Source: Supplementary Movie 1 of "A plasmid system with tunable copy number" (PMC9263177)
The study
The authors build plasmids whose copy number in E. coli is meant to be set by the experimenter. In pUC-pTet-sfGFP, the promoter of the RNA that primes plasmid replication is replaced by one inducible with anhydrotetracycline (aTc). The plasmid also carries constitutively expressed sfGFP and carbenicillin resistance.

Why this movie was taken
It is part of the single-cell work. E. coli carrying this plasmid, from a stock first grown at 10 ng/ml aTc, grow in microfluidic chambers (60 µm long, 7.5 µm wide, 1.05 µm thick) fed by a channel of fresh H medium with carbenicillin and aTc. Four panels, left to right, are labelled 0.01, 0.03, 0.1 and 1 ng/ml aTc (the paper's figure uses a partly different set of doses); each appears to show five stacked chambers. Epifluorescence of sfGFP, 100x objective, is displayed as log intensity: red is low, white intermediate, blue high. The printed clock runs from 0 to 4190 min, about 10 min per frame. No scale bar.

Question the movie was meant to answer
How do cell number, shape and sfGFP brightness behave over time at each aTc concentration?

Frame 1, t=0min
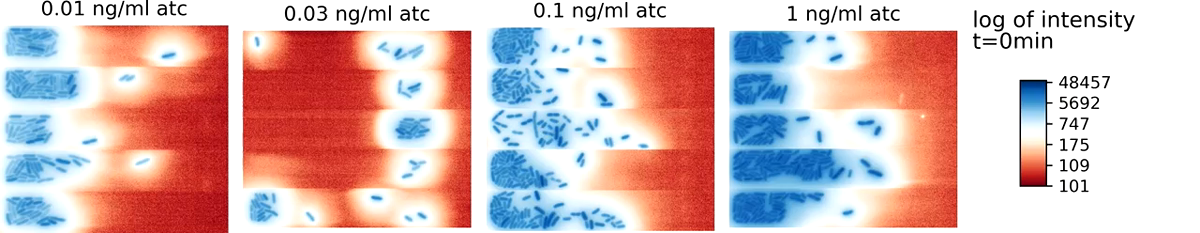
Each E. coli cell here carries a plasmid whose replication depends on the experimenter. In pUC-type plasmids, RNA II pairs with the origin and is processed into the primer for DNA polymerase I, while antisense RNA I restrains it. Here the primer's promoter is Tet-controlled: aTc releases TetR, so more aTc should mean more priming and more copies. sfGFP is constitutive, so its brightness roughly tracks gene dosage, with a lag because the stable protein is lost mainly through dilution by growth. The same plasmid carries carbenicillin resistance, so a cell with too few copies risks failed wall synthesis and lysis. The movie asks where along the aTc range replication keeps pace with division, and what high copy number costs.

At clock zero every visible cell is a short, sfGFP-bright rod, with no obvious filaments, as expected for plasmid-bearing cells from a 10 ng/ml stock. Packed cells at 1 ng/ml already look brighter than those at 0.01, perhaps because copy number began diverging before the clock started, though crowding adds light. The 0.03 chambers hold few cells, and their empty stretches sit at background; this probably reflects uneven loading rather than dose. The haloes are spread light, not leaked sfGFP.

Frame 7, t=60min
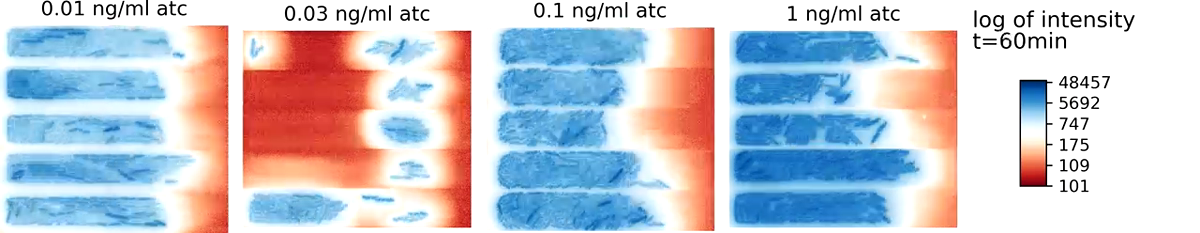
At every dose the E. coli are growing on carbenicillin, so most still carry enough plasmid to build walls, and inherited β-lactamase probably helps. At 0.01 ng/ml the colonies extend two- to three-fold. One isolated rod nearly doubles in length in 20 min and has shortened by 30 min, as if just divided, though only one daughter is visible.

Those 0.01 cells now form a pale sheet with a few brighter rods. sfGFP is probably being diluted by division as low priming lets copy number fall. The bright minority may be growing more slowly or have inherited more copies, since pUC plasmids lack active partitioning. Packed cells at 1 ng/ml stay three- to four-fold brighter, so crowding alone cannot explain the difference noted earlier.

Two 1 ng/ml chambers still have gaps, but the others fill well, so a growth cost is not established. At 0.03 the closed-end colony covers about 3.5 times its starting area, while most groups near the mouths roughly double and one spreads by only a third or so. Slower growth would explain that, though cells lost to the channel could contribute. No clear lysis or extreme filamentation is visible.

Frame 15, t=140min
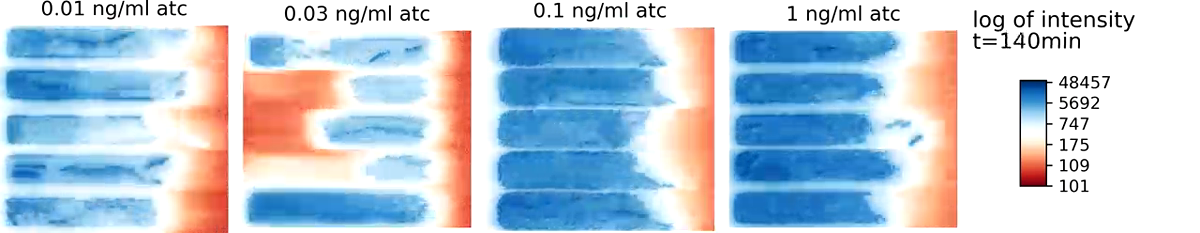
Most populations have passed from colony expansion to continuous turnover: E. coli fill the chambers at 0.01, 0.1 and 1 ng/ml, so further division probably pushes cells into the channel. The gaps at 1 ng/ml close by about 100 min, with loose rods later at one mouth, so high induction is not stopping growth.

At 0.03, the few rods at one closed end become a packed block, and the mouth colonies spread another 2.5- to 3-fold in 80 min. They are therefore growing steadily, with an apparent doubling time near an hour, rather than arrested; founders that were few and exposed to the channel may simply take longer to fill the space. The filled 0.03 chamber brightens as it packs, while sparser colonies at the same dose stay pale. Crowding therefore adds signal, though lineages may also differ in copy number.

sfGFP roughly doubles at the closed ends at 0.1. At 0.01 it becomes patchier, with pale regions beside bright streaks, probably unequal plasmid inheritance plus dilution. Some streaks may be elongated cells, but packed neighbours could look the same. No lysis is evident.

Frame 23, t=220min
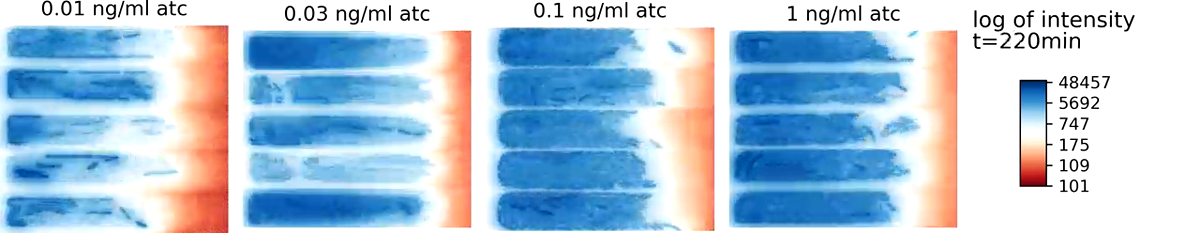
At 0.03 ng/ml the E. coli claim the last open space. Colonies near the mouths push inward as they divide, and by about 190 min some rods come loose ahead of the front. By 210 min cells occupy the closed ends, though two chambers still have a gap behind the main block.

One 0.03 chamber closes its gap by 170 min, then keeps brightening, most strongly at its closed end. Crowding alone therefore no longer explains the rise. Probably the deepest cells get less nutrient and grow more slowly, diluting sfGFP less; copy number may also rise there.

At 0.01 ng/ml the populations diverge further. In one chamber, long bright streaks of roughly 10 µm or more lie in a pale surround, favouring elongated cells, as expected if division is impaired, though end-to-end rods could mimic them. The pale areas could be plasmid-poor cells or gaps left by lost cells; fluorescence cannot separate these.

At 0.1 and 1 ng/ml the chambers stay full and evenly bright, with ragged, changing edges and loose rods at the mouths, consistent with replication keeping pace with division.

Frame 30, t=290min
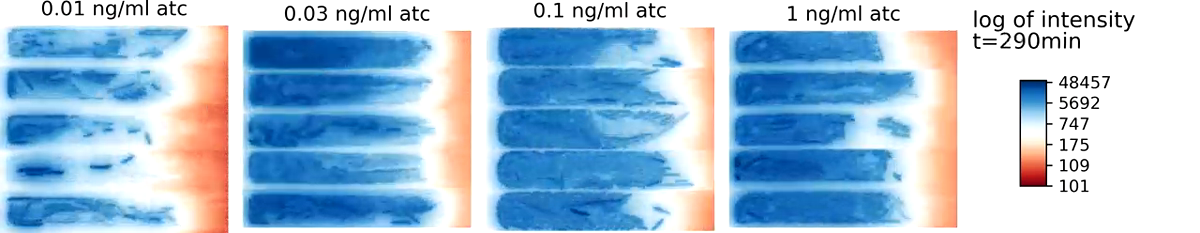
At 0.03 ng/ml the E. coli close their last gaps by about 240 min, then keep brightening, including in the two chambers that had been palest. Continued gain after packing suggests more sfGFP per cell, through slower dilution, rising copy number or both. Brighter patches in the middle chamber persist for over an hour, consistent with related cells staying together and sharing plasmid load.

At 0.01 the population thins. In one chamber the pale sheet fades, and a bright streak of roughly 20 µm gives way to shorter rods; by 290 min only scattered bright cells remain. Plasmid-poor cells were probably lost to carbenicillin or washed out, though non-fluorescent survivors would be invisible and no lysis is resolved.

At 0.1 a dim sector spreads near one mouth after 260 min, so "evenly bright" no longer holds. It is brighter than the open gaps at 1 ng/ml, suggesting a low-plasmid lineage rather than empty space. At 1 ng/ml, gaps near the mouths open and some refill within 10 to 20 min, as cells leave and others push forward.

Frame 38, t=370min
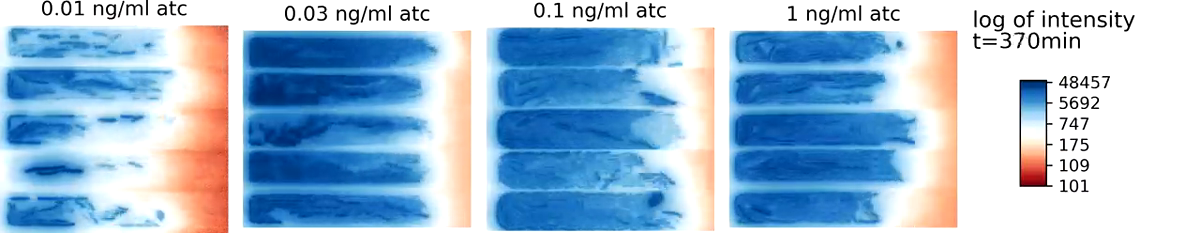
At 0.03 ng/ml the E. coli deep in the chambers appear to have nearly stopped growing while still making sfGFP. Over 70 min the bright-pale boundary in the middle chamber hardly shifts, although division should push cells outward, yet both sides brighten. This favours accumulation without dilution, perhaps through poor feeding or continued plasmid replication in slow cells. Brightness therefore cannot rank copy number across doses here.

At 0.1 and 1 ng/ml cell arrangements keep changing. The 1 ng/ml gap closes by 320 min, and at 0.1 the dim sectors in two chambers shrink toward the mouths, as if being expelled by growth behind them. In another 0.1 chamber, a bright elongated cell gives way at 340 min to a rounded bright body at its outer end, which is still there at 370. It is possibly a wall-deficient cell, though a clump could look the same.

At 0.01 more of the sheet breaks into scattered bright rods. One closed-end cluster of bright strands lengthens by only about a quarter over the interval, from roughly 13 to 17 µm. Survivors that retain sfGFP therefore still grow, but far more slowly than the early doubling.

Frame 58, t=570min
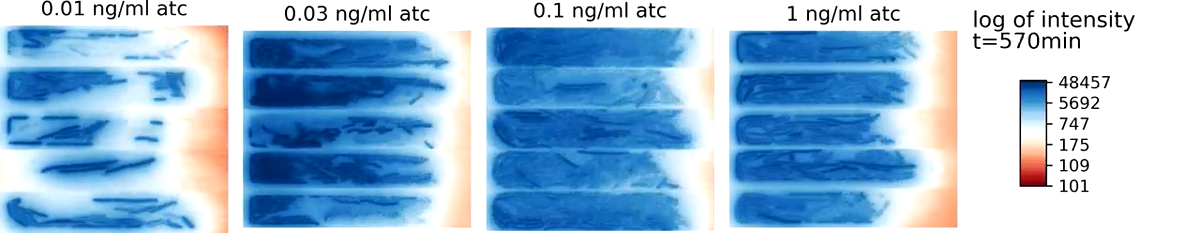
At 0.01 ng/ml the surviving E. coli keep growing with no clear division. In the near-empty chamber, a three-strand cluster roughly doubles its span over 200 min; its longest strand goes from about 12 to 25 µm with no clear increase in strand number. This growth is far slower than the early doubling, and sfGFP stays bright. Pale neighbours fade away by about 440 min, and elsewhere packed cells give way to separate long rods. Probably plasmid-poor cells succumb to carbenicillin while survivors retain enough β-lactamase to elongate but rarely to septate; inhibition of PBP3, the wall synthase that works at the division site, would fit.

At 0.03, bright clusters stand out sharply as paler areas open in the middle and lowest chambers, perhaps a delayed version of this loss. The bright block in another chamber advances outward, so deep growth there is slow rather than arrested.

At 0.1 and 1 ng/ml turnover keeps the chambers full. The dim 0.1 sectors largely clear. The rounded body vanishes between 390 and 400 min while the packed cells beside it stay, so it either burst or slipped out through the nearby mouth.

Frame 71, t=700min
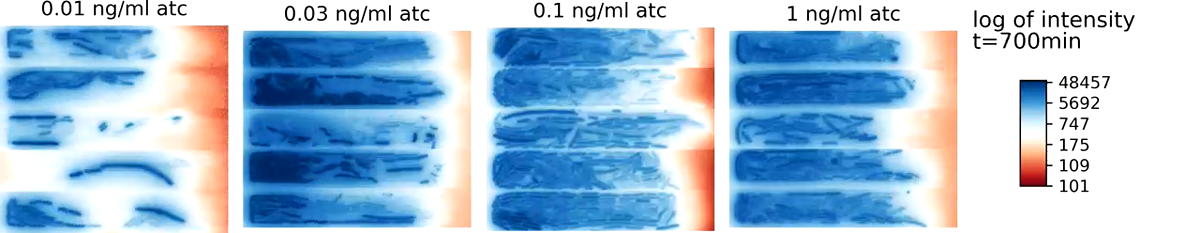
At 0.01 ng/ml the filamentous E. coli still elongate, and some now appear to divide off-centre. In the near-empty chamber one strand is lost early, while the remaining pair lengthens from about 25 to 35 µm. From 660 min short pieces separate at its inner end, and by 700 min one curved filament remains. Septation is therefore rare rather than absent, and probably polar, as in other E. coli filaments. Next door, a filament bundle slides outward and is gone by 680 min, so washout also thins these populations.

At 0.03, bright clusters break into separate rods while moderately bright cells fill the pale areas, most clearly in the lowest chamber. Paler lineages are probably outgrowing brighter ones, which weakens my delayed-loss reading.

At 1 ng/ml one chamber thins and holds long, bent strands. A rounded bright body there drifts outward from 620 min and disappears between 660 and 670, still deep inside the chamber, so lysis fits better than washout. Wall and division defects may therefore occur at high induction too, though the other chambers remain full.

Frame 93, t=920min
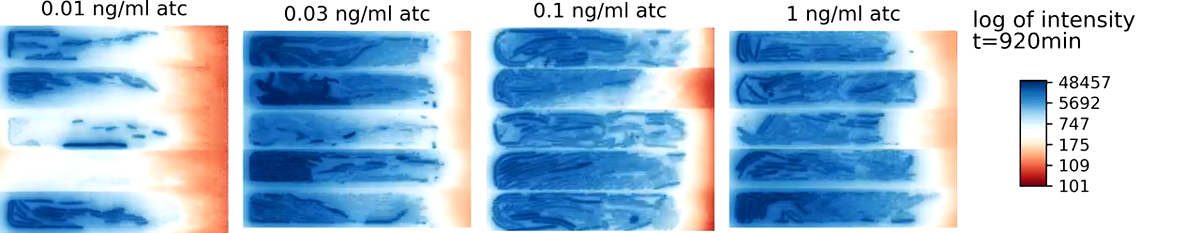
At 0.01 ng/ml the E. coli persist or disappear chamber by chamber. The lone curved filament gives way to a short cluster by 740 min, which drifts to the mouth and is gone by 830, leaving only faint marks. By contrast, short rods deep in the top and bottom chambers extend outward again after the outer cells leave. Survival probably depends on whether a dividing, plasmid-bearing cell remains at the closed end.

Next to that chamber, one thick filament only lengthens from about 14 to 20 µm while sliding outward. Thinner, dimmer short rods in files share its chamber, so low induction does not block division in every lineage. Faint cells behind the filament may be pushing it.

At 0.03, moderately bright cells spread at the expense of bright clusters in several chambers, supporting outgrowth, though one bright closed-end block persists. In the thinned 1 ng/ml chamber, a bent filament at the closed end dims to a pale outline by 720 min, and a new round body beside it is gone by 740, leaving specks. Loss in place like this suggests lysis rather than washout. Dividing cells refill the chamber by 920 min. At 0.1, one mouth empties while the other chambers stay full.

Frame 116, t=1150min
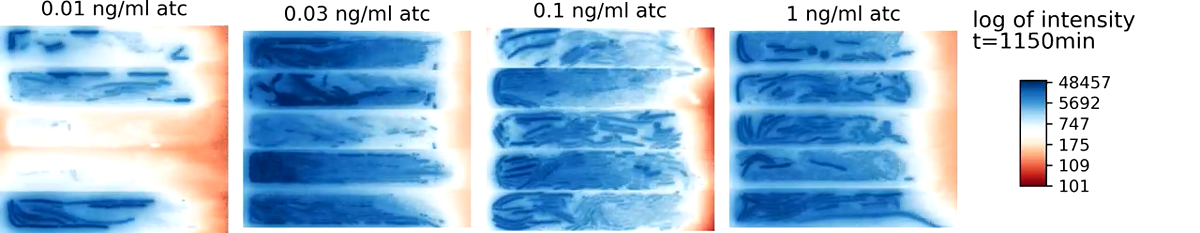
At 0.01 ng/ml the E. coli appear to be purged by slow growth and expulsion. The thick filament lengthens from about 20 to 27 µm by 1000 min while sliding outward, and is gone by 1020; short rods behind it then leave by 1070. In the chamber that looked empty, a very faint strand near the closed end lengthens from about 4 to 10 µm between 1010 and 1150 min, so cells almost without sfGFP can still grow there. In the top chamber bright rods spread apart by 1040, then mostly vanish, perhaps pushed by dim neighbours.

At 0.1 the emptied mouth refills with evenly, moderately bright cells, while long curved strands stand apart at other closed ends. At 0.03 the sharp edge of one bright block softens and bright clusters in the lowest chamber disappear. Both fit faster-dividing, probably lower-copy lineages displacing bright, elongated ones. At 1 ng/ml chambers stay full, but rounded bright bodies in the top chamber by 1150 suggest renewed wall or division defects.

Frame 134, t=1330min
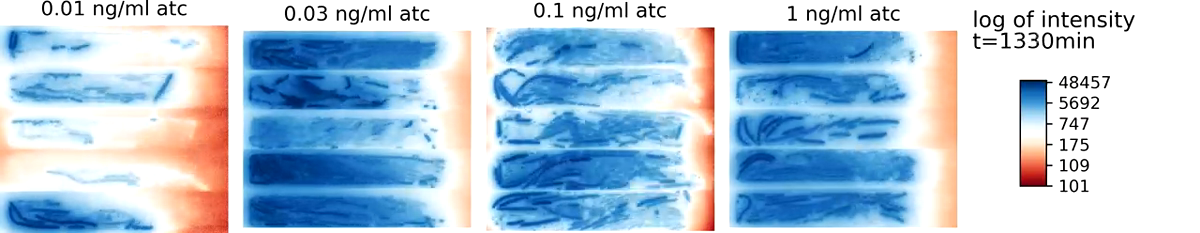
At 0.01 ng/ml the chambers that looked nearly empty hold living, very dim E. coli. Faint files build up along one chamber's wall from about 1240 min, and next door a dim wavy strand appears by 1280 and has extended by 1330. These cells probably carry few plasmids yet still grow in carbenicillin, perhaps helped by slow growth. In two other chambers, bright filaments reach the mouth or channel by 1210 and are gone by 1240, so length itself exposes cells to washout.

At 1 ng/ml one rounded body in the top chamber moves toward the mouth as evenly bright cells fill in behind it. It vanishes between 1320 and 1330 min while still about 8 µm inside the edge of the population, and the filament behind it moves only a few micrometres in that step. Lysis is therefore at least as likely as expulsion.

Elongated cells at closed ends can evade this purge: a fan of strands persists at 1 ng/ml, and at 0.1 a roughly 10 µm rod scarcely changes while shorter cells turn over beside it. One 0.1 mouth empties, then partly refills. At 0.03, bright clusters continue to fragment.

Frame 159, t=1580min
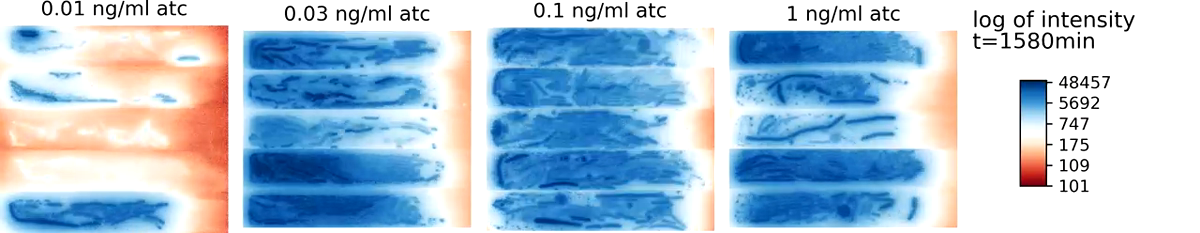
At 0.01 ng/ml the dim E. coli lineages fade again: their files thin to fragments by about 1500 min, and only faint marks remain in one of those two chambers by 1580. Their protection from carbenicillin was probably marginal, though dilution of sfGFP below detection would look similar. The bottom chamber still holds a dense, bright population.

At 0.1, shorter, evenly bright cells replace most of the mixed filaments. A thick, very bright cell persists from about 1460 to 1560 and is gone by 1580, while one mouth empties and refills within 40 min. The roughly 10 µm rod is also gone by 1460, so a closed-end position only delays loss.

At 1 ng/ml the opposite happens in two chambers: packed cells give way to sparse strands, several around 20 µm, so elongation continues with little division. In one of them a curved strand at the closed end contracts into a bright lump at 1460 min and is gone 10 min later, leaving only specks, which suggests lysis in place. High plasmid or sfGFP load could cause these defects, but the other chambers remain dense. At 0.03, bright clusters separate further.

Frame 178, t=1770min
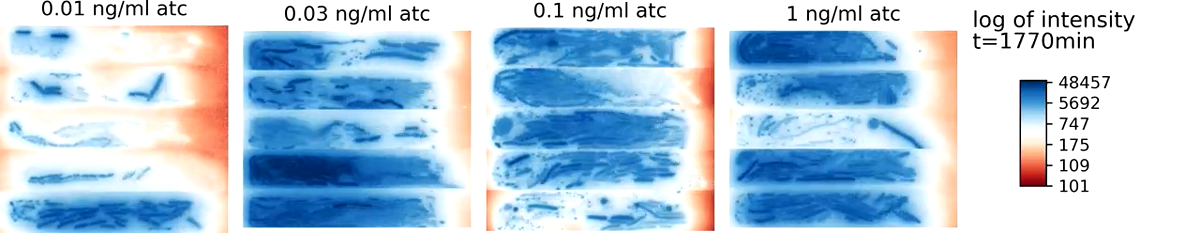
At 0.01 ng/ml the E. coli recover from very few survivors. In a chamber that looked empty, a faint short rod near the closed end at 1640 min becomes a file of separate rods by 1770, several-fold longer and clearly brighter. Next door the dim file also extends and brightens. Since sfGFP rises despite growth, copy number is probably recovering, with carbenicillin favouring plasmid-richer cells.

At 0.1, two chambers thin, one to scattered rods and small round bodies. Elsewhere a thick, very bright rod lengthens only about 15% in 160 min before disappearing by 1770, and a neighbouring bright rod barely changes, linking high sfGFP to near-arrest, though not showing which causes which. At another closed end a compact bright cell rounds up and dims around 1600-1620 min, then persists as a large round body, probably wall-deficient.

At 1 ng/ml one sparse chamber refills, but the other loses its cells. A strand of roughly 30 µm fades in place between 1700 and 1750 min to a pale outline, so it probably leaks sfGFP through a failed membrane. Beside it, a thick filament shows no bulb at 1750 but a round, swollen inner end at 1760, which brightens by 1770, suggesting a sudden wall defect.

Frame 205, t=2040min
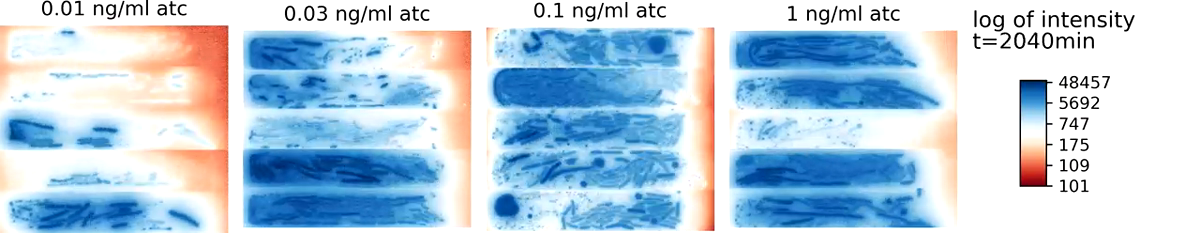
At 0.1 ng/ml one E. coli lineage appears to grow without a normal wall. A small round body at the bottom chamber's closed end widens from about 4 to 7 µm between 1860 and 2040 min, roughly tripling in area while brightening. It is therefore probably intact and still making sfGFP, adding cytoplasm without dividing, unlike a lysing cell. In another chamber the large round body at the closed end vanishes between 1780 and 1800 min while its neighbours hardly move, so it probably lysed in place.

At 0.03, paler, probably lower-copy cells displace brighter ones: the middle chamber becomes an evenly pale sheet by 1950, and the brightest block breaks into separate filaments. The top chamber loses its last outer cells by 1950, leaving a motionless bright block and a field of fixed specks, probably arrested cells and debris.

At 0.01 the recovery splits. One dim file becomes thick, bright rods by 2000, but its neighbour extends until about 1900, then thins and fades, so rising sfGFP did not signal lasting copy-number recovery there.

At 1 ng/ml the swollen filament is gone by 1780, within 10 min. The faint strands left behind do not change and are probably empty remnants, while other chambers stay dense.

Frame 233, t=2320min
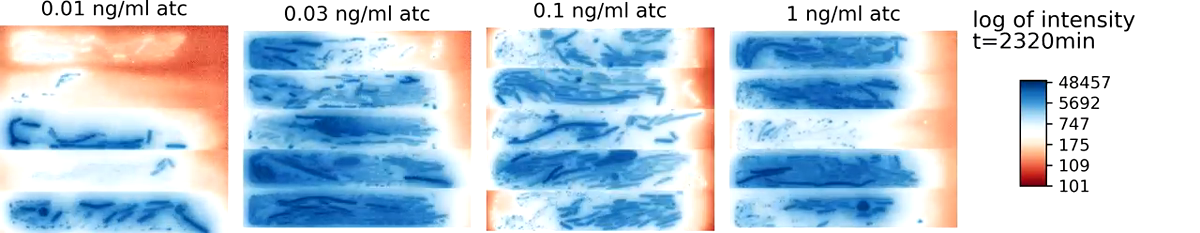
At 0.1 ng/ml the large, probably wall-deficient E. coli keeps enlarging until it bursts. It becomes irregular and spreads to about 8 by 10 µm by 2240 min, near the brightness ceiling, and is intact at 2260. At 2270 only an even, pale patch fills that closed end, and by 2280 the patch has cleared. sfGFP released into the chamber and washed away would look exactly like this, so lysis in place is likely; packed rods between it and the mouth did not move out. The closed end is still empty but for specks at 2320. The neighbouring dense block breaks into curved strands.

At 0.03, one thick filament shows expulsion directly: it stays about 14 µm long from 2180 min yet moves roughly 20 µm outward, fastest in the last 20 min, so growing neighbours or flow must carry it. In the middle chamber a bright core emerges within the pale sheet and spreads, so paler lineages do not always win; copy number may be rebounding there, or growth slowing. The top chamber's block does not change.

At 0.01, one dim lineage forms a long strand by 2230, then leaves only short rods near the mouth. At 1 ng/ml the bottom chamber thins and partly refills, with a round body by 2320; the remnants in the sparse chamber do not change.

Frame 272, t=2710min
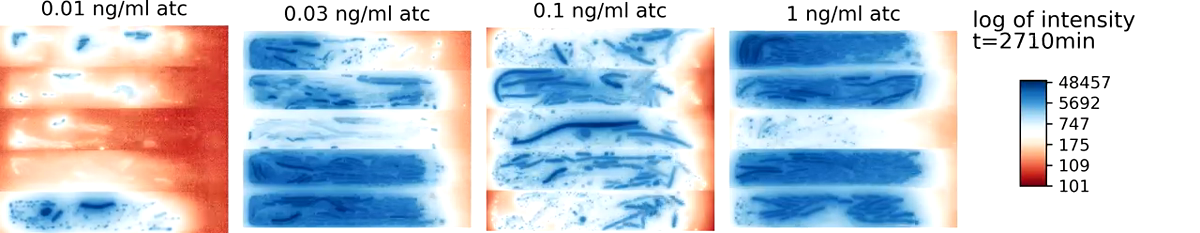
At 0.03 ng/ml the E. coli of the middle chamber lose their bright lineage quickly. The bright core fills much of the chamber until 2490 min, only separate bent rods remain at 2500, these move to the mouth by 2570, and faint, long strands hold the space by 2580. The rebound I suggested was therefore short-lived. Washout of a destabilised block is likely, though lysis could contribute; the strands probably carry few plasmids. The next chamber instead packs densely and brightens, so the same aTc supports opposite states.

At 0.1, one filament lengthens from about 33 to 43 µm and thickens while neighbours leave, so biosynthesis continues without division. A rounded body in the top chamber stretches to roughly 10 µm by 2450, then is gone at 2460 while specks and rods around it stay put. Such abrupt loss points to bursting, probably of another wall-deficient cell.

At 0.01, bright cells leave the middle chamber, but a dim file in the top one lengthens, brightens and splits into clusters by 2710. In the bottom chamber a round body, a thick filament and many specks barely change, so most of what remains there is probably arrested or dead.

At 1 ng/ml the thinned bottom chamber largely refills.

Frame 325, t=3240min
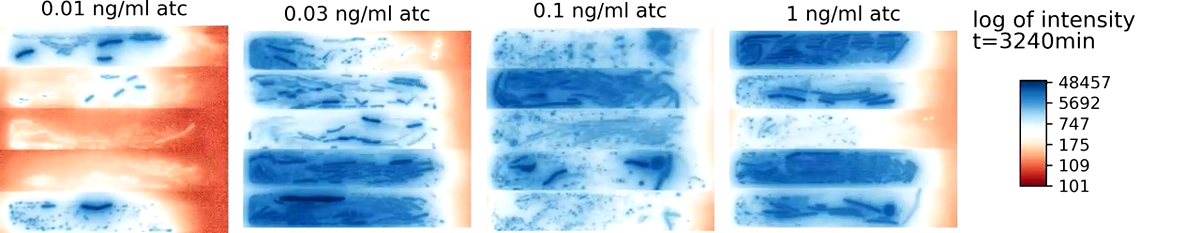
At 0.1 ng/ml the long E. coli filament, stable in length since 2710 min, fails by losing local wall strength. A bright bulb appears at its outward end by about 3010 min and widens to some 4 µm by 3150 while the filament thins and dims, so cytoplasm is probably being squeezed into the bulge. Both vanish between 3170 and 3180, leaving fine, dim strands, so the cell most likely burst. In E. coli treated with cephalexin such bulges swell for minutes before lysis (PMC8372035); here swelling lasts over two hours, perhaps because β-lactamase limits the damage. In the top chamber a round body grows from about 3.5 to 6 µm and brightens, so it too was synthesising sfGFP, then is gone just as abruptly by 3170. Next door, another filament extends into the channel and is lost, and a dense population brightens behind it, though haze over that panel exaggerates this.

At 0.01, the top cluster spreads into thick, bright rods. Below it, a faint strand gives way to several separate, brighter rods by 3240, while another dim lineage flourishes briefly and fades. The bottom chamber's round body is lost by 2800; the rest of it stays fixed.

At 0.03, the middle chamber's faint population brightens, then breaks into bent rods. At 1 ng/ml, two chambers thin to long strands. A round body deep in a packed chamber vanishes by 3160, leaving a pale gap that rods refill by about 3210, a clear case of lysis in place.

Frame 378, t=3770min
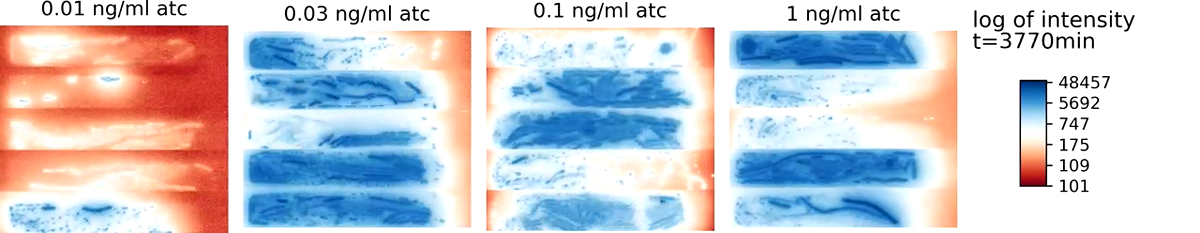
At 0.1 ng/ml one brighter E. coli lineage takes over a chamber that had held pale cells. A small bright group near the closed end at 3420 min is a broad patch by 3500, half a chamber by 3590 and nearly a full one by 3680. Such rapid spread with rising sfGFP means these cells divide well while keeping more plasmid, so brightness does not always mark slow growth. Next door the dense block breaks into thick strands and vacates its closed end. Two other chambers die out instead: in one, a bright round body of about 5 µm vanishes between 3490 and 3500 and an irregular bright body at the closed end between 3730 and 3740, while the specks around them stay fixed, so both probably lysed. The other holds only specks and one unchanging round body.

At 0.01 one bright rod, about 7 µm throughout, travels some 20 µm outward from 3330 to 3590 and is gone by 3680. Dim cells fill its chamber, supporting expulsion by plasmid-poor neighbours, although flow could help. A dim filament also reaches the channel and is lost.

At 0.03 a surviving file rebuilds half of the middle chamber, while the top chamber's unchanged strands look arrested. At 1 ng/ml one chamber loses its last strands by 3680, and a thick, wavy filament persists in the bottom one.

